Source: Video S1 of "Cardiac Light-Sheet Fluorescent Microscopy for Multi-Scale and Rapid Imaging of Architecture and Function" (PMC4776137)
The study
The authors build a tunable light-sheet fluorescence microscope for hearts of different sizes (live zebrafish embryos, cleared adult zebrafish hearts, cleared neonatal mouse hearts) and combine it with image processing to study heart structure and function.

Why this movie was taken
It is the example of fast imaging in a living embryo. A single optical section through the embryonic zebrafish heart is shown in one panel, without labels. Green is GFP in heart muscle (the cmlc2 promoter is cardiomyocyte-specific); red is DsRed, marking the blood. The two signals were captured and synchronized. In the methods, embryos are anaesthetised with tricaine, held in low-melt agarose and filmed at about 100 frames per second, with a heart rate of about 2 beats per second. The embryo's age, frame interval and scale for this movie are not stated, and many frames in the file are repeats. No drug or injury treatment is mentioned.

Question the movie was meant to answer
How do the heart muscle and the blood move, relative to each other, as the heart beats?

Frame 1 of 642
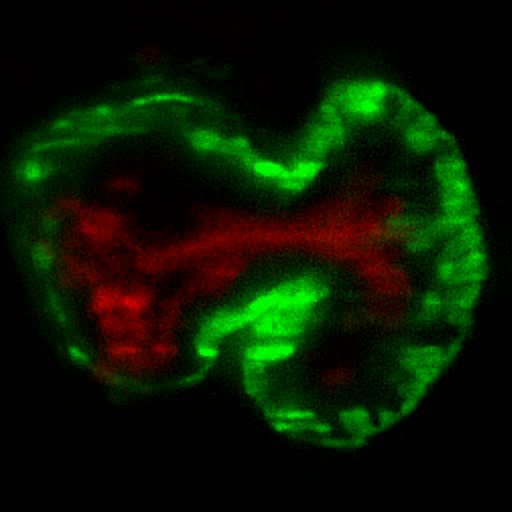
This is the two-chambered heart of a zebrafish embryo, cut in optical section. The atrium has the thin wall, one flattened cardiomyocyte layer marked by cmlc2-driven GFP. The ventricle has the thicker wall, with muscle ridges projecting inward that are probably early trabeculae, which would suggest an embryo of about three days or more. Between them the myocardium narrows into the atrioventricular canal. In zebrafish generally, a pacemaker at the venous inflow starts each beat, excitation crosses the atrium, slows at the canal and then sweeps the ventricle, so the atrium empties into a relaxed ventricle before the ventricle ejects. The movie tests how these wall movements drive the DsRed-marked blood.

The heart appears to be in ventricular filling. Blood forms a continuous stream through the open canal and spreads into two branches inside a wide ventricle, while much blood remains in the still-large atrium. One frame cannot prove flow direction, nor whether the atrium is already contracting or the ventricle is filling passively. The unlabelled gap between blood and canal muscle probably holds endocardium, extracellular matrix and developing valve tissue, and cell-free plasma may add to the dark space in the chambers.

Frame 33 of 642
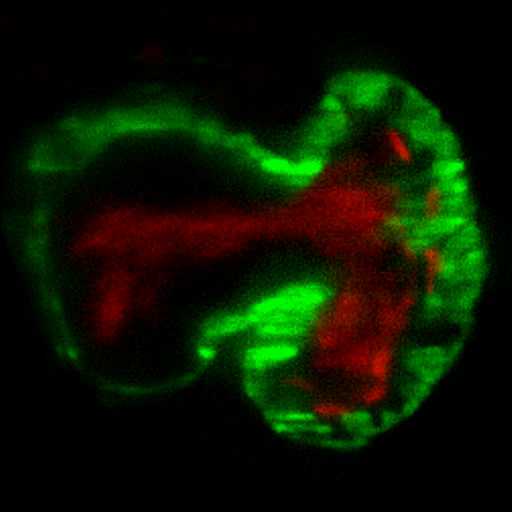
Blood is crossing into a ventricle that is not yet ejecting. The atrium's share of the labelled blood falls from about two thirds to a quarter, leaving a central stream and one side streak, while blood spreads through the ventricle and around its bend. This supports forward flow through the open canal, whose muscle walls now stand about a tenth further apart.

The muscle moves far less than the blood. The atrial cavity is no smaller than before, although its roof looks thicker and softer and its outer far wall has shifted slightly inward, as expected if cardiomyocytes are just starting to shorten; motion blur or tissue shifting into the section could add to this. The atrial wall has therefore moved too little to explain the transfer in this section. Passive filling, emptying outside this plane, or imperfect timing between the muscle and blood signals remain possible.

The ventricular outline barely changes. Incoming blood cells seem to occupy space previously without labelled cells, perhaps plasma-filled. Some reach recesses between the muscle ridges, where their crisp outlines suggest slower movement than in the smeared central stream. The preceding images are repeats, so this abrupt change gives no filling speed.

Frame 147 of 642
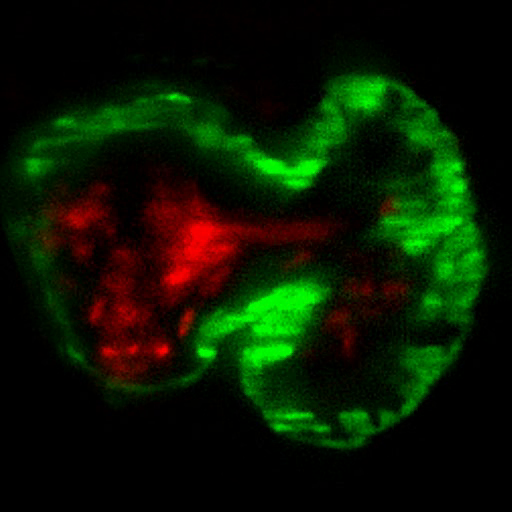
The heart is at the start of another filling phase, after ventricular contraction has narrowed that chamber and nearly emptied it of labelled blood. The atrium refilled while the ventricle contracted and is now at its largest, packed with DsRed-marked cells. As the ventricular muscle relaxes and the chamber widens, a thin tongue of blood enters the canal. In the muscle alone, the ventricle widens before the atrium shrinks in each beat, by about a third of a beat, so ventricular recoil may help start filling before atrial contraction completes it. Later in each beat, the atrium shrinks and the ventricle rounds out, its wall thinning.

The canal largely clears of labelled cells between filling phases, with no obvious return jet. This fits closure by the canal walls or early valve tissue, although neither valve nor outflow tract is visible.

Blood seems to move too early for the muscle: half of it has crossed a fifth to a third of a beat before the atrial wall has drawn halfway in, and frame 33 had nearly this muscle shape with much more blood across. An atrium cannot empty that far around an unchanged cavity unless other fluid replaces the blood, so the blood signal is probably paired slightly ahead of the muscle. The repeating motion shows no lasting change in heart structure.

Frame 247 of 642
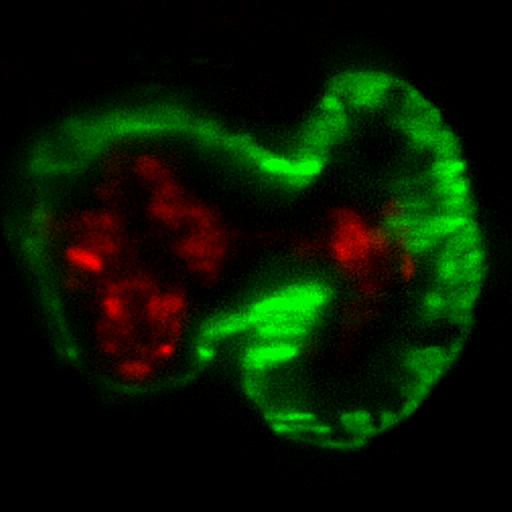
The heart is at the start of filling. The ventricle reached its narrowest a few images ago and its outer wall has already recovered about two thirds of its outward travel, while the atrium is at its largest, its roof softened as if shortening is beginning. The blood is poised to cross: most lies in the atrium, and a compact cluster remains in the ventricle, so this section does not empty completely. Over the beat leading here, blood streams through the canal into a rounded, thin-walled ventricle; then the atrium refills as the ventricular wall thickens and its blood gathers into a shrinking central pool. The chambers thus fill in alternation, as sequential excitation would produce.

The canal muscle opens and closes once per beat. It stands widest when the atrium is fullest and the ventricle is widening, and comes about a third closer as the atrium reaches its smallest and the ventricle begins to contract. Its walls could therefore help close the passage before ejection, probably pressing together unlabelled cushion or valve tissue. An isolated blood cell lingers there during ejection, so closure may be imperfect or the cell may be trapped; its identity between images is uncertain.

Muscle signal streaks far inward from the ventricle's outer wall only briefly, while that wall moves outward. Rapid motion or a slanted cut may therefore exaggerate what I called trabeculae. The heart shows no lasting structural change.

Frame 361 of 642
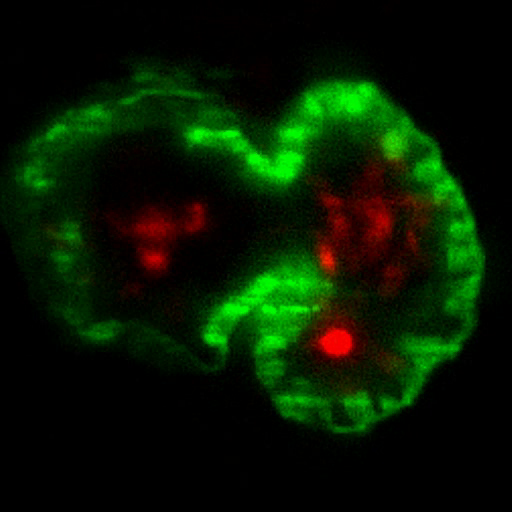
The heart is well into ventricular ejection. The ventricle has completed most of its narrowing and its wall has thickened, its blood has drawn into the centre, and a small cluster of cells marks the start of atrial refilling. In the beat leading here, a ventricle full of blood mostly empties while the atrium refills. The next inflow then crosses the canal as a smeared, probably fast stream, splitting into two branches. That stream passes as the atrial wall draws in, so muscle and blood agree better here than in the first beats.

A compact, bright DsRed body appears in the ventricle during one ejection and stays through the following inflow and into the present contraction, shifting only a little between images. If it is one cell or clump, some blood escapes one ejection, sheltered beside the main stream. Different cells entering the section could look similar.

The canal muscle is still wide as the stream starts and comes about a third closer while it passes, staying close now. The passage is therefore widest before most blood crosses, and unlabelled cushion or valve tissue probably decides when flow actually stops. An isolated cell lingers in the canal late in ejection without being swept into the atrium, favouring trapping over a strong leak. No lasting structural change is visible.

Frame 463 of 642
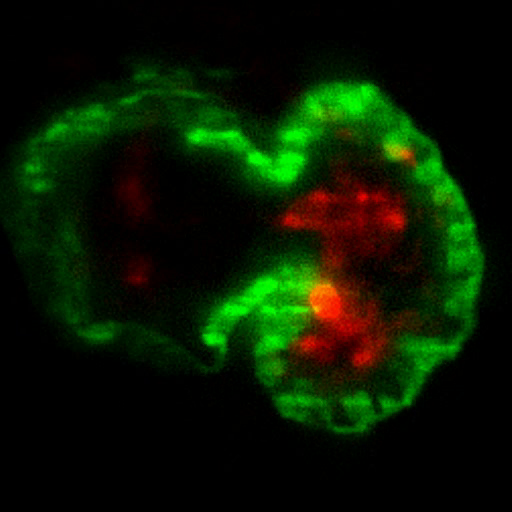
The two signals now disagree. By its muscle the heart is late in ventricular ejection: the ventricle has completed most of its narrowing, its wall is thick and the atrium is already widening again, a posture close to frame 361. By its blood the heart has only just finished filling: the atrium has given up nearly all its labelled blood, the canal has cleared, and the ventricle holds crisp clusters of cells. They were smeared during inflow, so the blood has probably slowed before being driven out.

In the beat leading here, the ventricle empties gradually as the atrium packs with cells. The ventricle is then fully widened and thin-walled about half a beat before most labelled blood crosses, and the atrial wall has already drawn in around a packed chamber, with some blood lying on the muscle. Recoil filling would bring blood in as the chamber widens, so this growing delay is more likely a timing error between the signals. The muscle and the blood each keep a regular rhythm.

The bright body seen at frame 361 left the section within the next images. Another now lies beside the canal lip, overlapping muscle; it seems to have arrived with this inflow, since none comparable was in the emptying ventricle. No lasting structural change is visible.

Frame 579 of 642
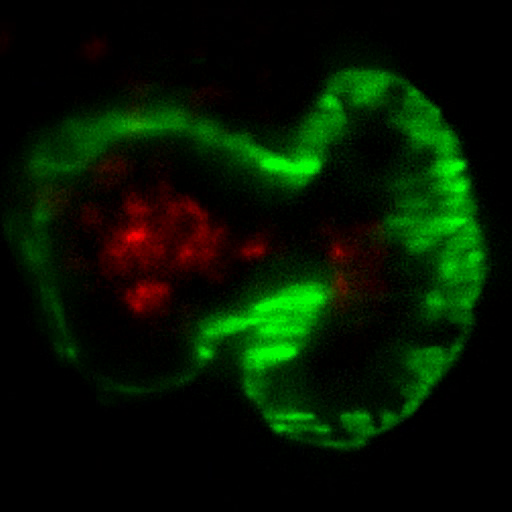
Blood and muscle again show different moments of the beat. Ventricular blood has just been ejected: only a few DsRed-marked cells remain beside the canal, and the atrium is refilled. The muscle is already at the start of the next filling: the atrium is at its largest, the canal walls stand nearly at their widest, and the ventricle has recovered about two thirds of its outward travel. Nothing matches the bright clump at frame 463, so that blood has probably left.

Over the last beat, a blood cell sits in the canal while the ventricle loses its blood, creeping slightly toward the atrium but never racing back. The cell there in the previous emptying appears to move forward with the next filling. Both fit cells trapped among closing cushion or valve tissue that ventricular pressure nudges backward, rather than a strong leak.

The ventricle is fully rounded before labelled blood crosses, the main stream arrives when its wall is already thickening, and some atrial blood overlaps or lies outside the atrial muscle. Blood cannot pass through the wall, so the blood signal now lags the muscle through imperfect synchronization, by roughly a fifth of a beat against the atrial wall. This delay therefore says nothing about recoil. Alternating filling still holds, and no lasting structural change is visible.

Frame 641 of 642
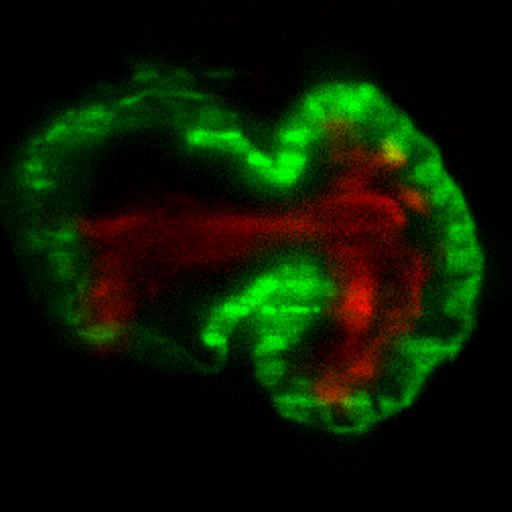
Blood ends the movie in ventricular filling: DsRed-marked cells stream through the canal as a smear and spread toward both ends of the ventricle. In the beat leading here, blood crosses, then the atrium clears as the ventricle fills with sharper cells. The atrium then refills while the ventricular blood shrinks to a small central residue, until the next stream crosses. A bright body beside the canal lip appears after inflow and is gone once the ventricle has largely emptied, which fits ejection within one beat.

The muscle does not match this filling. It is late in ventricular ejection, with a thick-walled, narrowed ventricle and a widening atrium, in nearly the posture of frames 361 and 463. Over the last beats the atrial wall draws inward around a still-packed chamber, and the ventricle rounds and thins before much blood enters, leaving blood on or outside the muscle.

The blood now trails the atrial wall by about a quarter of a beat, whereas it led by a third in the first moving beats and matched it near frame 361. The muscle repeats about every 25.3 frames and the blood about every 26.0. One beating heart cannot keep two such rhythms, so the recordings probably drifted apart. Within each signal the beat stays regular, and inflow closely matches the previous beat.

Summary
The embryonic zebrafish heart works as two pumps in series. The thin-walled atrium gathers blood and passes it through the atrioventricular canal to the thicker, ridged ventricle, whose wall thickens and whose blood pool shrinks during ejection while the atrium refills. In zebrafish generally, excitation from the inflow pacemaker, delayed at the canal, produces this order.

Repeated images fill frames 1 to about 48. The myocardium then beats regularly, about every 25.3 frames, making roughly 23 beats with no lasting structural change. Elapsed time, and so heart rate, cannot be calculated. Blood streams into the ventricle at frames 1 and 641, begins to enter at frame 147, and has mostly left the atrium by frame 463.

The blood signal repeats more slowly, about every 26.0 frames. It therefore drifts steadily against the muscle: blood crosses a third of a beat before the atrial wall draws in at first, together with it near frames 355-380, and about a quarter of a beat after it at the end. One heart cannot do this, so the two signals were probably recorded separately and imperfectly synchronized. Frames 361, 463 and 641, which share one muscle posture (late ejection) but not one blood distribution, show the drift.

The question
The movie answers this partly. Blood moves between the chambers once per beat. It fills the atrium while the ventricle's blood shrinks away, then crosses as a narrow stream that splits inside the ventricle (frames 1, 147, 463, 641). The muscle alternates too: the ventricle rounds and thins as it relaxes, then thickens and narrows, while the atrium widens. The canal muscle is widest when the atrium is fullest and about a third closer as ventricular contraction begins, so it could help close the passage.

Exact timing between wall and blood is not resolved, because of the drift; the closest agreement is around the middle of the movie, where the stream crosses as the atrial wall draws in. Recoil therefore cannot be separated from atrial contraction as the driver of filling by comparing the two signals. Ejection is inferred from blood disappearing, since the outflow tract is not visible.

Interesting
First, compact blood bodies linger in the canal while the ventricle's blood empties, in about ten of the beats. Some creep toward the atrium (before frame 579), others toward the ventricle, and none races back. Closing cushion or valve tissue may trap them; a slow leak is possible, since reversing flow at the canal is known in zebrafish of two to three days (PMC2773122, PMC8284633). Confidence is moderate to low. Labelling endocardium and tracking cells with simultaneous two-channel imaging would test this.

Second, the inflow splits toward both ends of the ventricle (frames 1, 641). In other zebrafish work, flow influences valve growth through klf2a (PMC2773122), and contractility or blood flow is needed for trabeculation signals (PMC5477525), so this path may load some endocardium more than the rest. The split is fairly certain, its developmental role a guess. Flow mapping with a shear-responsive klf2a reporter, before and after altering flow, would test it.

Third, in the muscle signal alone the ventricle widens before the atrium shrinks in every beat, by roughly a third of a beat. This does not depend on the blood, so relaxation may draw in some fluid before atrial contraction finishes filling. Tissue shifting through this single section could mimic it, so confidence is moderate. Chamber volumes from fast three-dimensional imaging would test it. By contrast, DsRed lying on the ventricular wall at frames 463 and 641 is probably not lodged blood: such overlap is absent in the moving beats before frame 200 and common after 350, as expected when blood of a full ventricle is laid over contracted muscle.

